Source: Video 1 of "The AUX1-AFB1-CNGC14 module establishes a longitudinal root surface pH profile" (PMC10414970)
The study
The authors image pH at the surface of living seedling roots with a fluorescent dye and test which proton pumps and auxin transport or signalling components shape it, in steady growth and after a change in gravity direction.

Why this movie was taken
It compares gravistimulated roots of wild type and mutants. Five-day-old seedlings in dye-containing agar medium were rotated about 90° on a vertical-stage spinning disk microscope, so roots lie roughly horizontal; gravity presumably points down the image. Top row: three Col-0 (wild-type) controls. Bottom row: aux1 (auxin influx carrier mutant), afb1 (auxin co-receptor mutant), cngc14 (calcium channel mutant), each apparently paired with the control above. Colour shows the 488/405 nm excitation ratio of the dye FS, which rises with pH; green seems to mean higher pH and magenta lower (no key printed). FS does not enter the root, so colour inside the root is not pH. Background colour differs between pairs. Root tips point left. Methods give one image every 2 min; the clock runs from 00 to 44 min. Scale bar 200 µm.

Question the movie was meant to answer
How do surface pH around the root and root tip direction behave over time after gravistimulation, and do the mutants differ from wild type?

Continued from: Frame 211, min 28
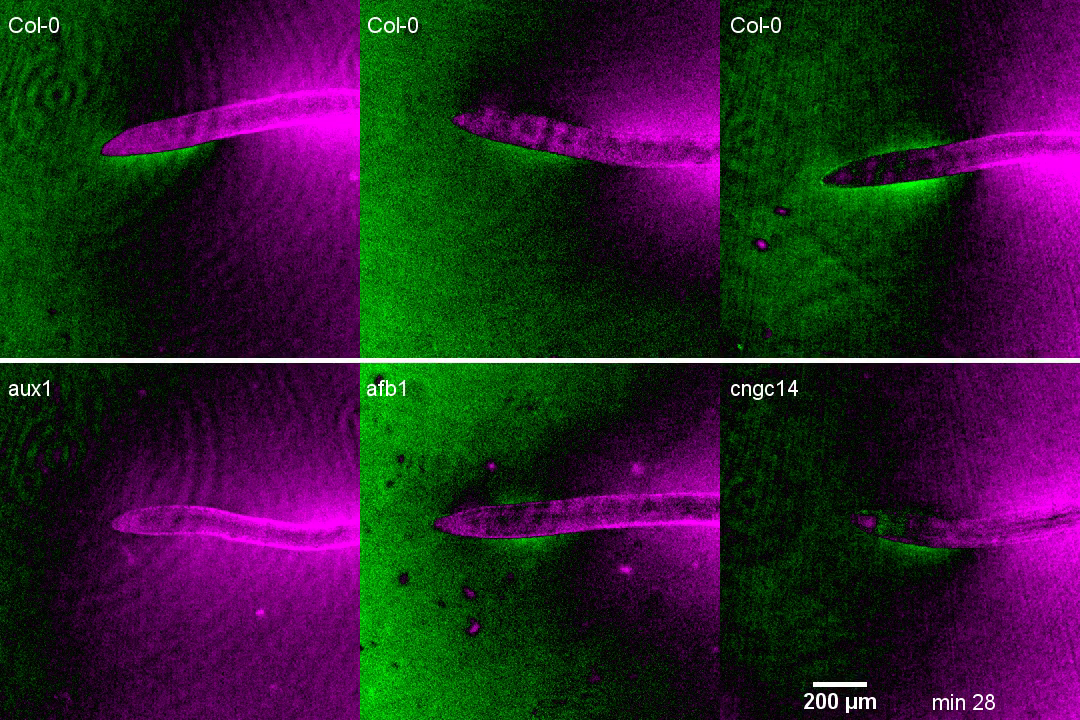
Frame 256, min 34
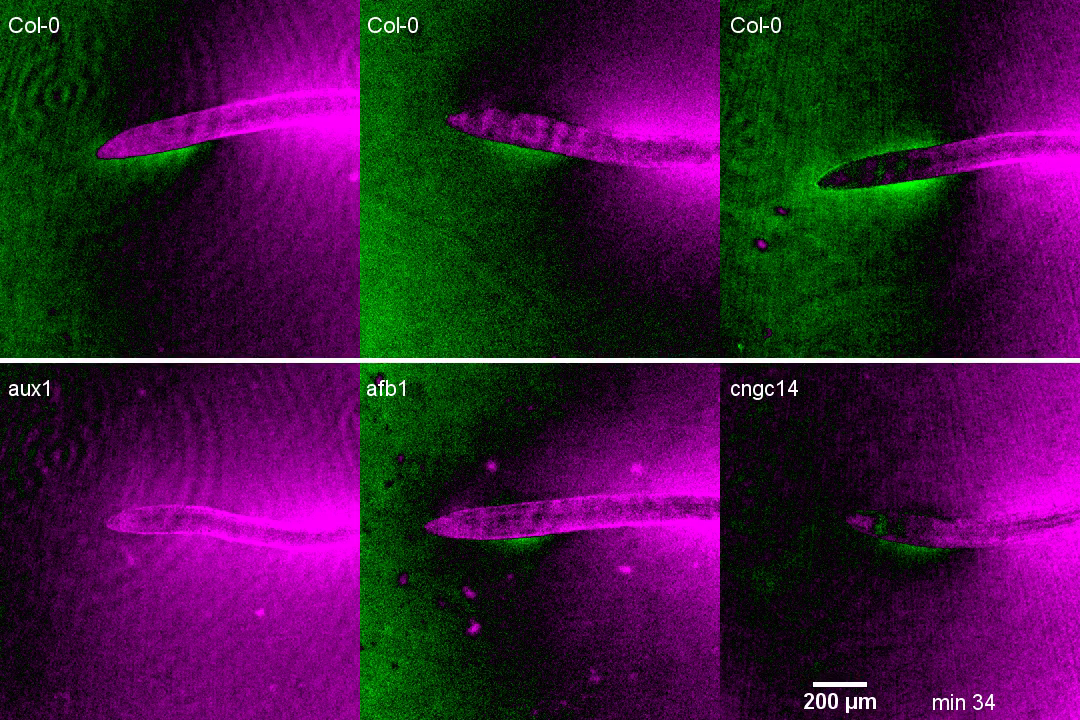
Wild-type roots are bending steadily while lower-flank influx persists. Since the start, the left and right controls have turned about 7° downward and the middle one 4–5°, and over these six minutes the left and right tips drop more steeply than their axes slope. A small growth difference between the flanks, sustained beside the alkaline lower surface, probably accounts for this. The right root also keeps its alkaline upper rim.

The afb1 root darkens on both flanks as acid medium spreads tipward. The small upper patch and the lower band lose FS signal mainly in step with their surroundings, and a faint upper patch and a short lower band both remain, so its lower-side bias is unchanged. Weak auxin asymmetry probably still reaches the afb1 epidermis, and this root has turned roughly 5–7°, much like wild type. The cngc14 root holds its short lower band in increasingly acid medium, consistent with continued H+-ATPase export, but has turned only 1–2°; aux1 has neither a band nor a turn.

Every root elongates, by roughly 20–25 µm over six minutes in most, nearer 15 µm in cngc14 and about 35 µm in afb1.

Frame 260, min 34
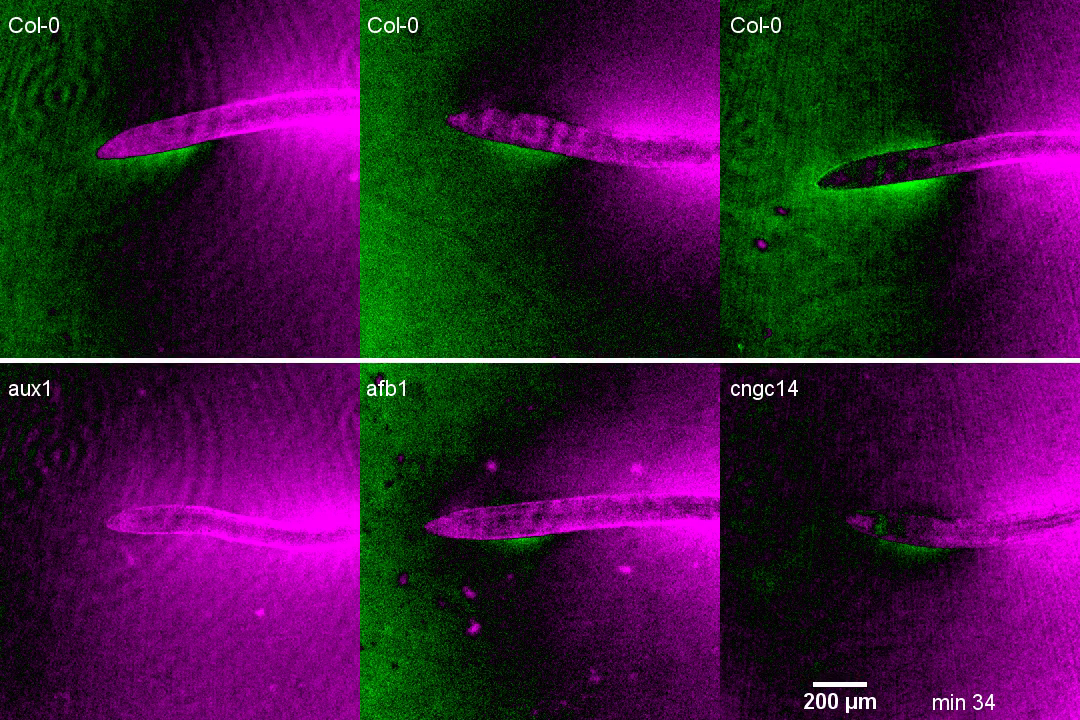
The roots show no new behaviour here: the clock stays at min 34, and every tip and surface pH pattern is unchanged, so this is the same time point held on screen. It cannot tell us whether elongation, bending or proton flux has paused.

The held view does underline how differently the two responses run in wild type. The lower flank of all three controls is still the more alkaline one, an asymmetry that was in place by min 02, yet the tips have turned by only 4–7° and the middle root still points above horizontal. Surface proton flux changes within minutes, whereas the tip angle changes slowly because it probably depends on a small growth difference between the flanks adding up over time. The afb1 and cngc14 roots keep short lower bands and aux1 has none, which still fits a need for auxin uptake upstream of the asymmetry, though each mutant is a single root.

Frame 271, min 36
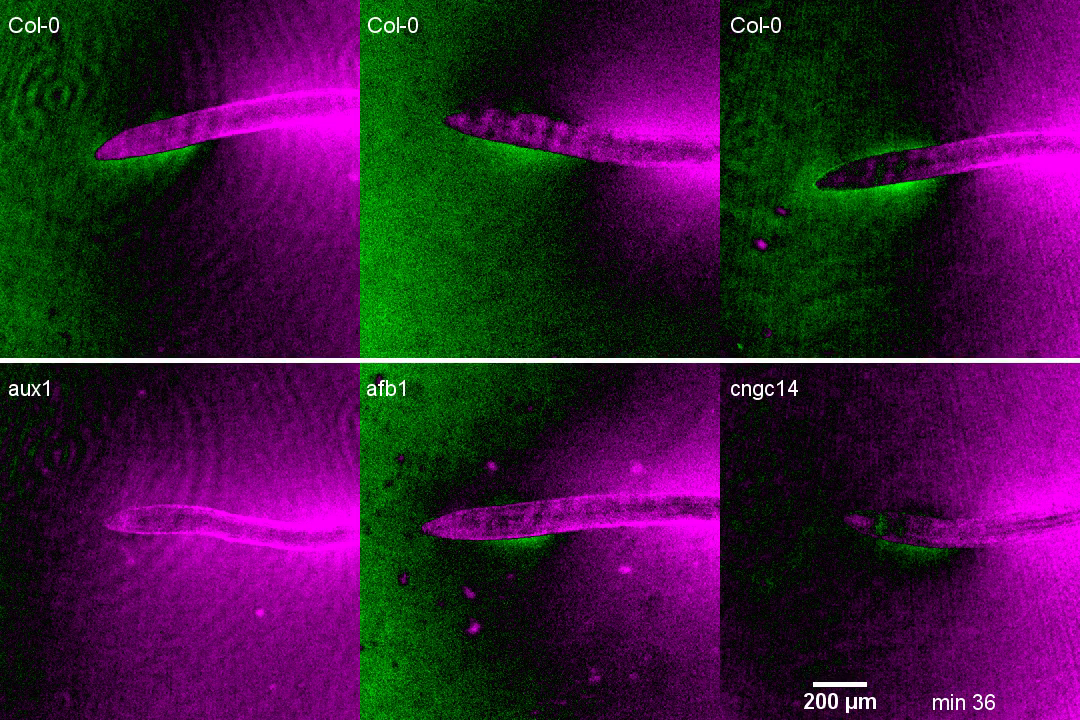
Wild-type roots hold their surface pH asymmetry, with net proton influx still strongest along the lower flank behind the tip. In the right control FS drops through much of the medium, the lower band and the thinner upper rim by similar amounts, so both flanks keep their excess over the surroundings. A shift shared by band, rim and medium is probably a field-wide ratio fluctuation, and I do not read it as a burst of H+-ATPase export. The paired cngc14 medium hardly changes, while the other two pairs drift slightly toward higher ratio.

The afb1 and cngc14 roots keep short lower bands, and aux1 still has none. The slight signal along afb1's upper flank is no larger than before, so its lower-side bias stands.

The tips advance by roughly 5–12 µm, least in cngc14 and most in afb1, showing continued elongation in every genotype. Two minutes adds too little curvature to measure, although the left control tip again edges slightly downward.

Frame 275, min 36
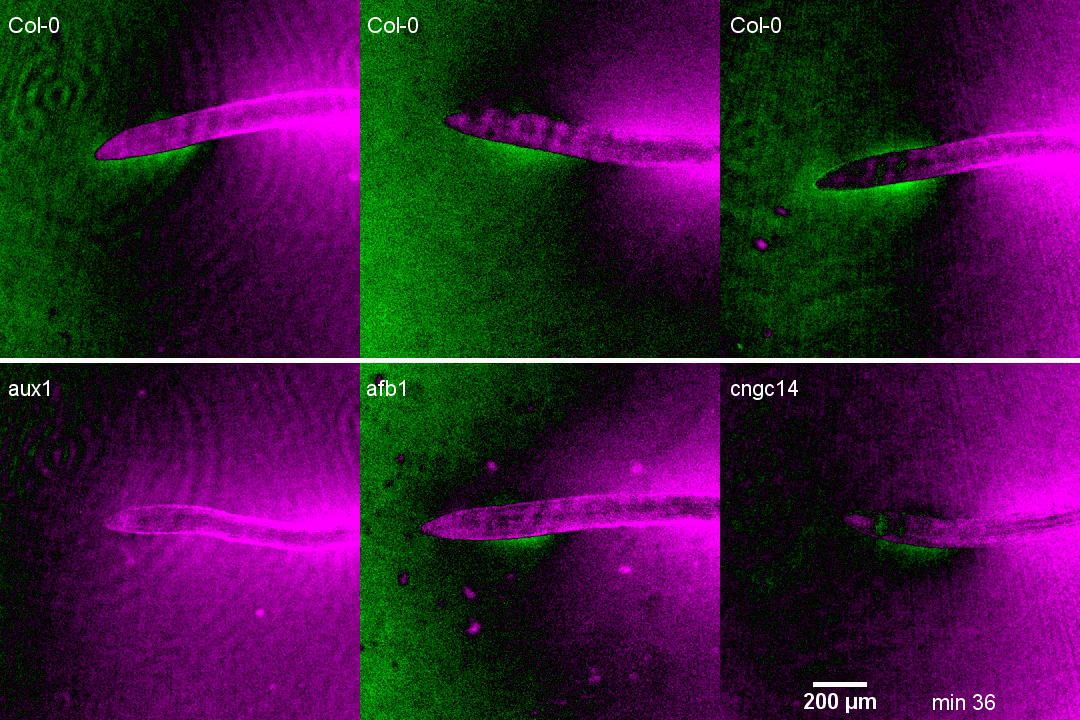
The roots show no new behaviour here: the clock stays at min 36, and every tip and surface pH pattern is unchanged, so this is the same time point held on screen. It says nothing about whether growth, bending or proton flux has paused.

The held view does show how local the asymmetry is. In the wild-type roots, the lower-flank alkalinity sits behind the tip and gives way shootward to acid medium that lies both above and below the older root. Net proton influx therefore dominates only in a short stretch of epidermis, probably where redirected auxin acts, while H+-ATPase export probably prevails on both sides farther back. The afb1 and cngc14 roots have weaker lower bands in a similar position. The aux1 root has the acid surroundings but no alkaline band, so what it lacks is probably the auxin-dependent influx rather than proton export.

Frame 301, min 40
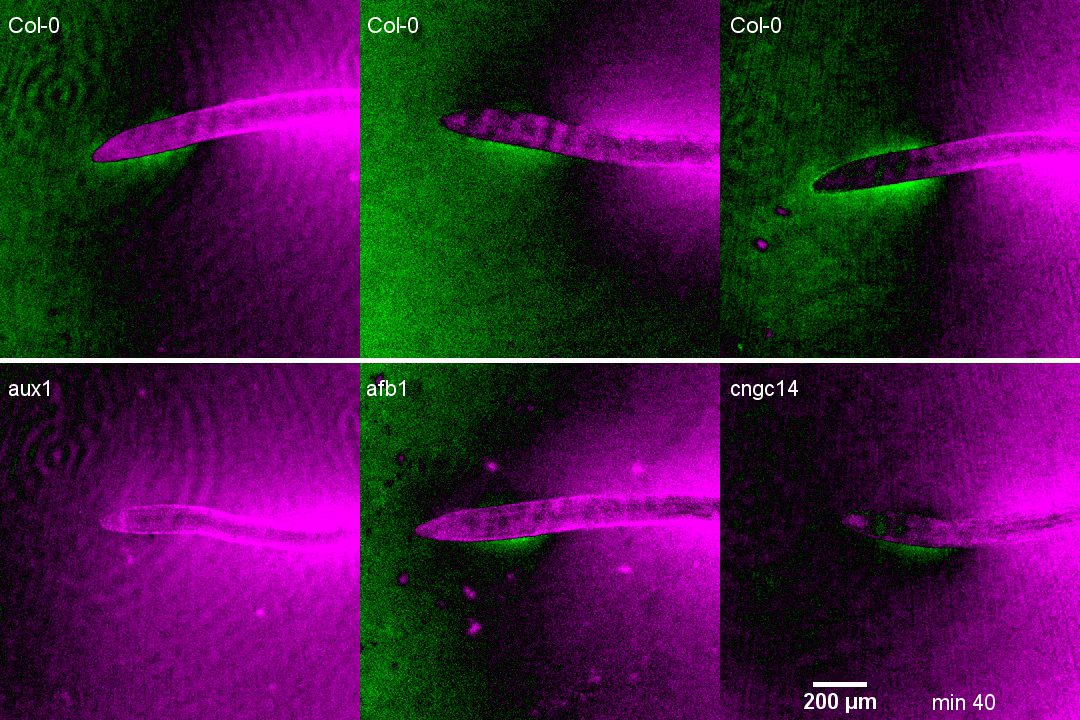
The wild-type roots keep net proton influx dominant below while their tips turn further downward. Over four minutes the left and right control tips drop a little over half as far as they advance, steeper than their axes slope. Since the start they have turned about 9–10°, and the middle root 7–9° even though its tip still moves almost level. Differential elongation is therefore accumulating into a bend in all three.

In the right control FS reports a more alkaline upper rim by min 40, beside a persistent lower band. This rim has risen and fallen before, so the upper epidermis probably shifts between near balance and weak net influx, and bending does not require an acid upper surface.

The afb1 root's short lower band now stands out more strongly from its surroundings: it gains some FS signal as the medium below becomes slightly more acid, so net proton influx there is probably increasing. This root has also turned 7–9°, as far as wild type. Its tip advances most, roughly 25 µm versus 10–20 µm elsewhere, which revives the possibility of weaker growth inhibition. The cngc14 root holds its lower band but has turned only about 2°, and aux1 elongates nearly level without a band.

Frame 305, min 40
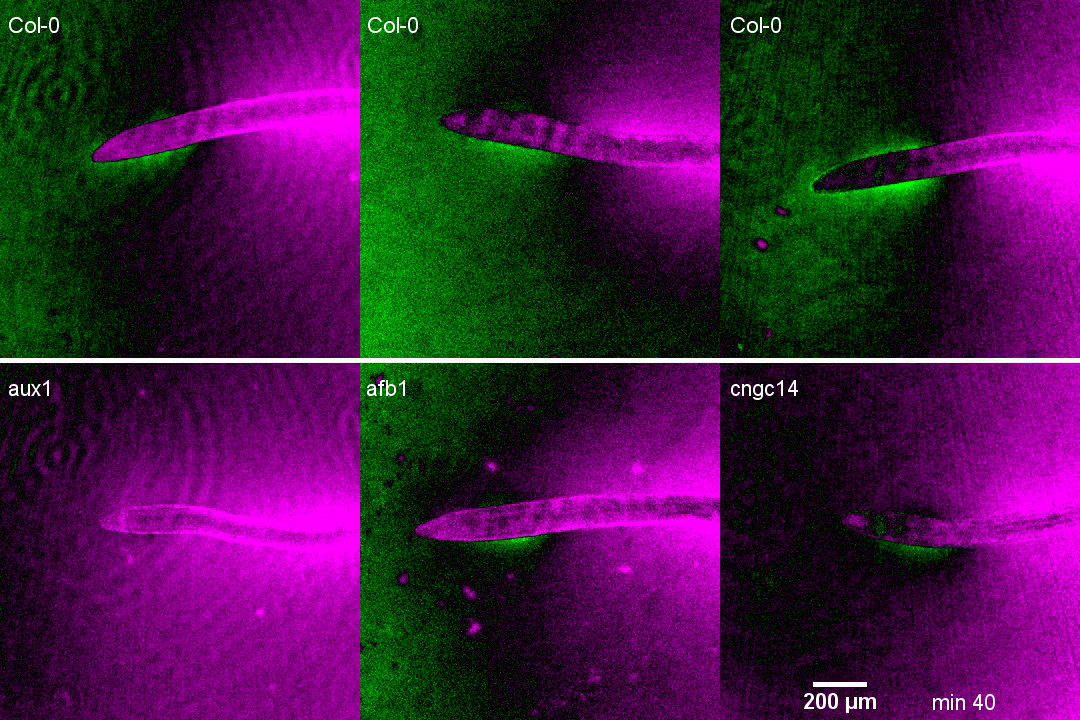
The roots show no new behaviour here: the clock stays at min 40, and every tip and surface pH pattern is unchanged, so this is the same time point held on screen. It says nothing about whether growth, bending or proton flux has paused.

The held view does show that asymmetry need not mean one flank is switched off. The right control has an obvious alkaline upper rim and the left a faint one, each opposite the stronger lower band. The afb1 root also has a very faint upper patch opposite its lower band. Both flanks of this zone probably keep some capacity for influx, or at least export less acid than older epidermis, with auxin redistribution biasing the balance downward. The aux1 root shows no such patch on either flank, consistent with a need for auxin uptake.

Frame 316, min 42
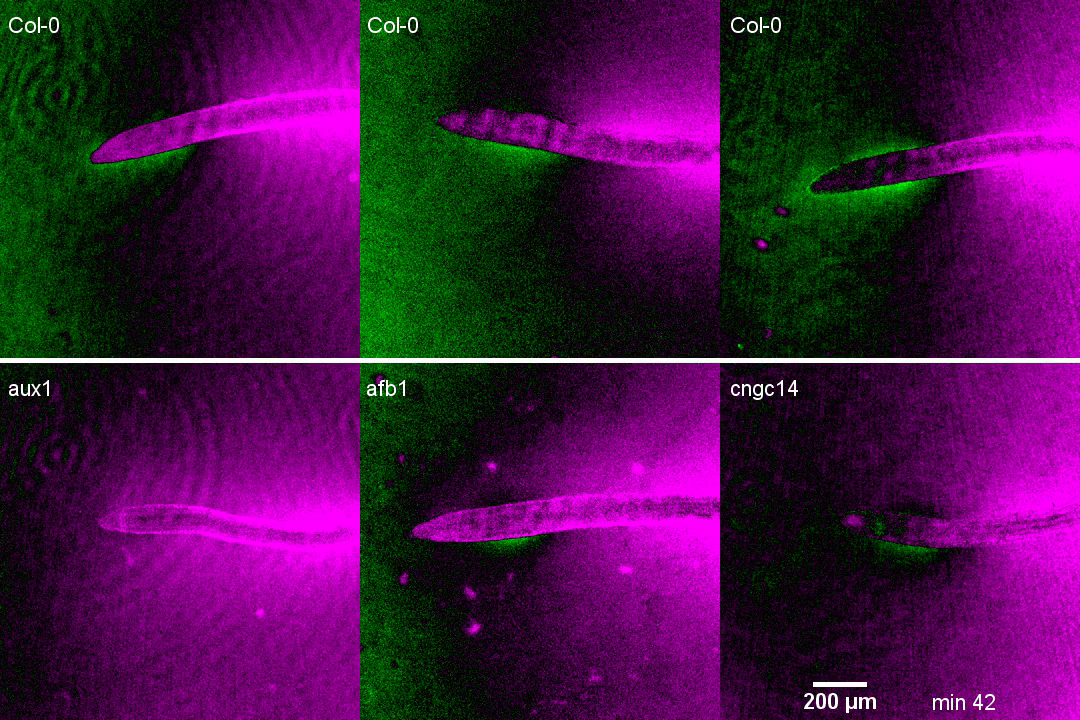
Wild-type roots keep net proton influx dominant on the lower flank while the surrounding medium drifts toward lower ratio. The middle control shows this most clearly: FS dims ahead of the root and acid signal spreads below its older part, yet the lower band behind the tip stays distinct. The medium of the paired afb1 root shifts the same way, so much of this change is probably field-wide rather than a burst of H+-ATPase export. In the right control the lower band dims while the upper rim holds, so the difference between its flanks shrinks by about a third. Lower-side influx may be easing there, but it still exceeds the upper side.

The afb1 root's very faint upper patch nearly disappears while its short lower band persists, though most of that loss follows the darkening medium. The cngc14 root keeps its lower band, and aux1 still has none.

Tips advance by roughly 5–12 µm, least in cngc14. Elongation therefore continues in every root, but two minutes adds little measurable curvature.

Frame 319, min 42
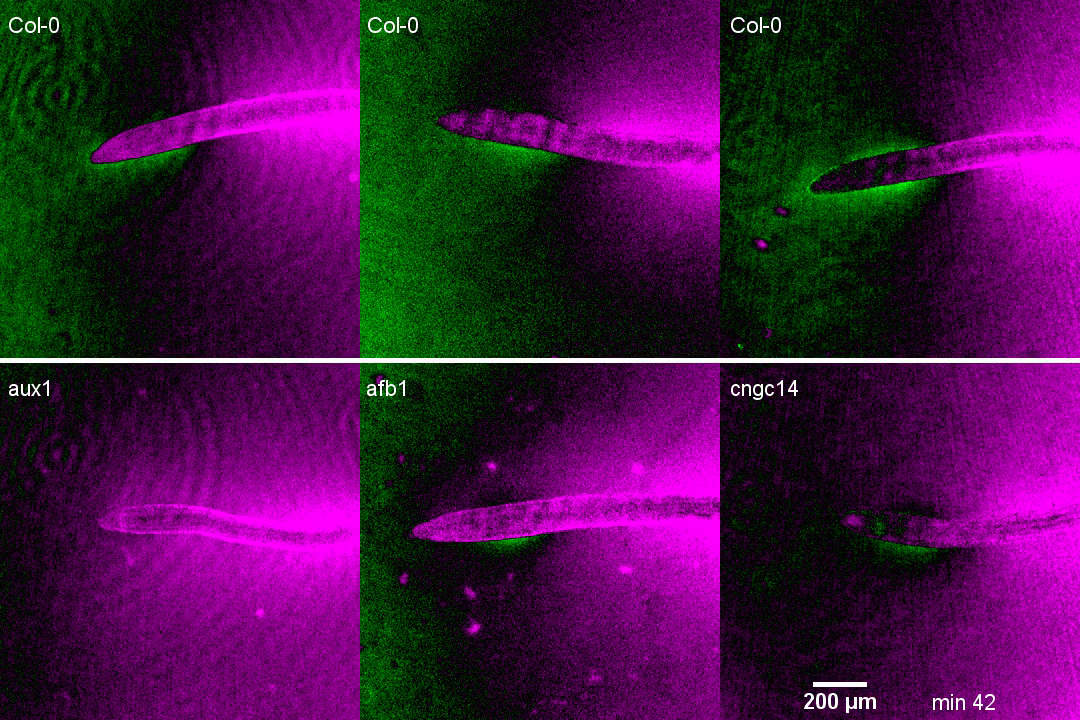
The roots show no new behaviour here: the clock stays at min 42, and every tip and surface pH pattern is unchanged, so this is the same time point held on screen. It says nothing about whether growth, bending or proton flux has paused.

The held view does help in judging what aux1 lacks. The medium around aux1 reads more acid than around its control, which could in principle mask a weak alkaline band. The cngc14 root, however, still raises FS signal along its lower flank although its medium also reads low, so a dim background alone does not hide local influx. The aux1 root shows no such rise on either flank, so any net proton influx there is probably very small, consistent with a need for auxin uptake. The medium right beside aux1 is more acid than around the cngc14 tip, so a slight influx could still be masked by H+-ATPase export.

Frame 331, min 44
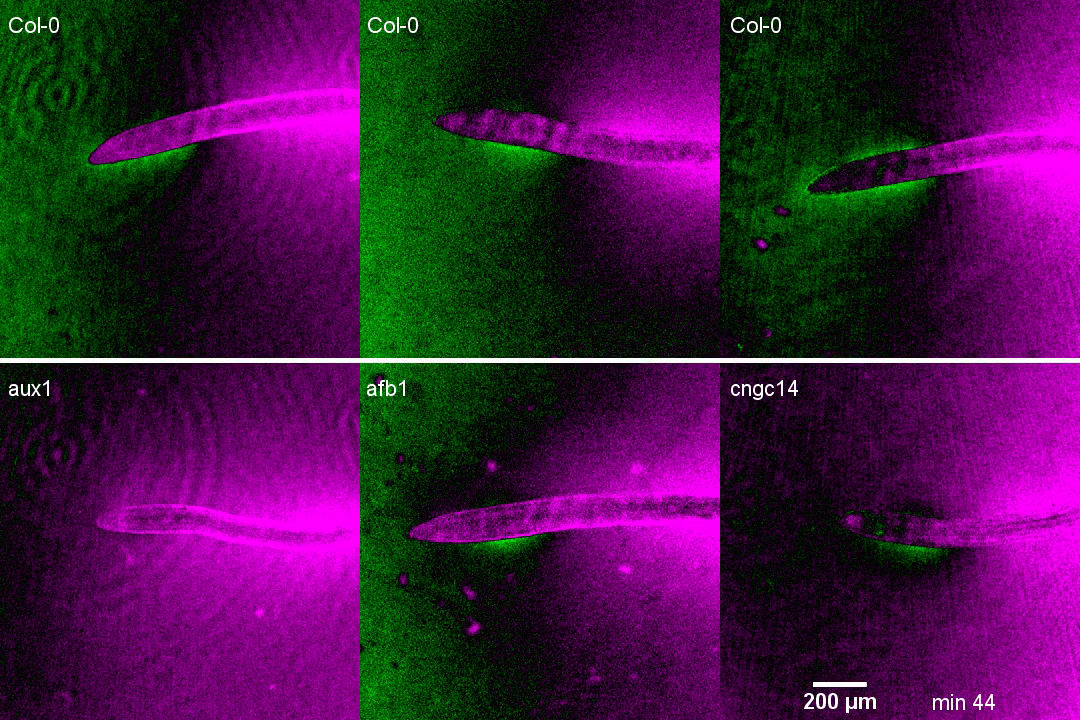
The wild-type roots end the recording with net proton influx still strongest on the lower flank, although in the right control the difference between flanks has shrunk to about half its usual size. The middle control and its paired afb1 root both sit in medium that returns toward higher ratio, reversing the shift at min 42. This supports reading that shift as a field-wide fluctuation, since neither root is likely to switch H+-ATPase export off and on in step with the other. The afb1 lower band gains more than its medium does and is now as distinct as at any time, while its upper patch only follows the medium. The cngc14 root keeps its short lower band and aux1 still has none.

Tips advance by roughly 5–12 µm. Over the whole movie, wild-type surface pH became asymmetric by min 02, bending was measurable by about min 16, and all three roots had turned roughly 8–11° by the end. The afb1 root turned about as far, cngc14 only 2–3°, and aux1 not at all. The asymmetry probably belongs to the rapid auxin response, delayed or weakened without AFB1 or CNGC14 and not detectable without AUX1. With one root per mutant, these bending differences remain provisional.

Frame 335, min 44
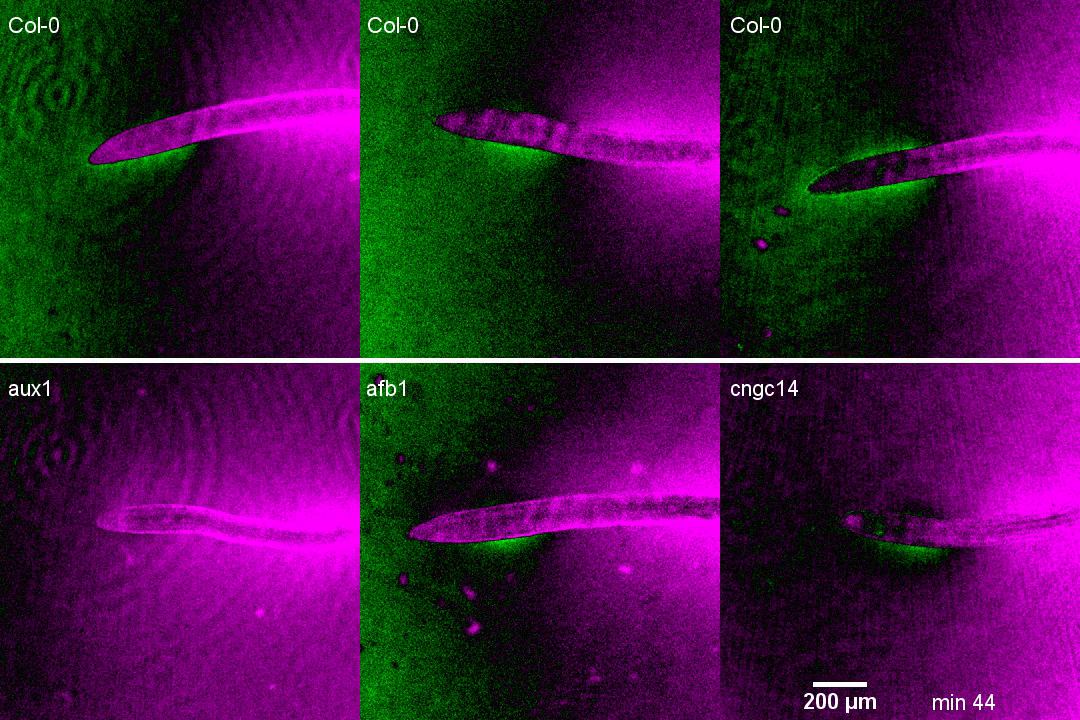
The roots show no new behaviour here: the clock stays at min 44, and every tip and surface pH pattern is unchanged, so this is the same time point held on screen. It says nothing about whether growth, bending or proton flux has paused.

The held view does show what the mutants lack. In afb1 and cngc14 what is reduced is mainly the length and strength of the alkaline band. The cngc14 root ends with a clear band below and almost none above, whereas the right control is alkaline on both flanks, so cngc14 still distinguishes its flanks at least as well as its control does now. Its asymmetry became clear by about min 10, and afb1's by about min 14, against min 02 in wild type. Auxin redistribution probably works in both, while the calcium channel and AFB1 probably make the surface response faster and stronger. Yet afb1 has bent like wild type and cngc14 hardly at all, so the surface pH difference alone does not predict the bend. One root of each cannot establish those delays.

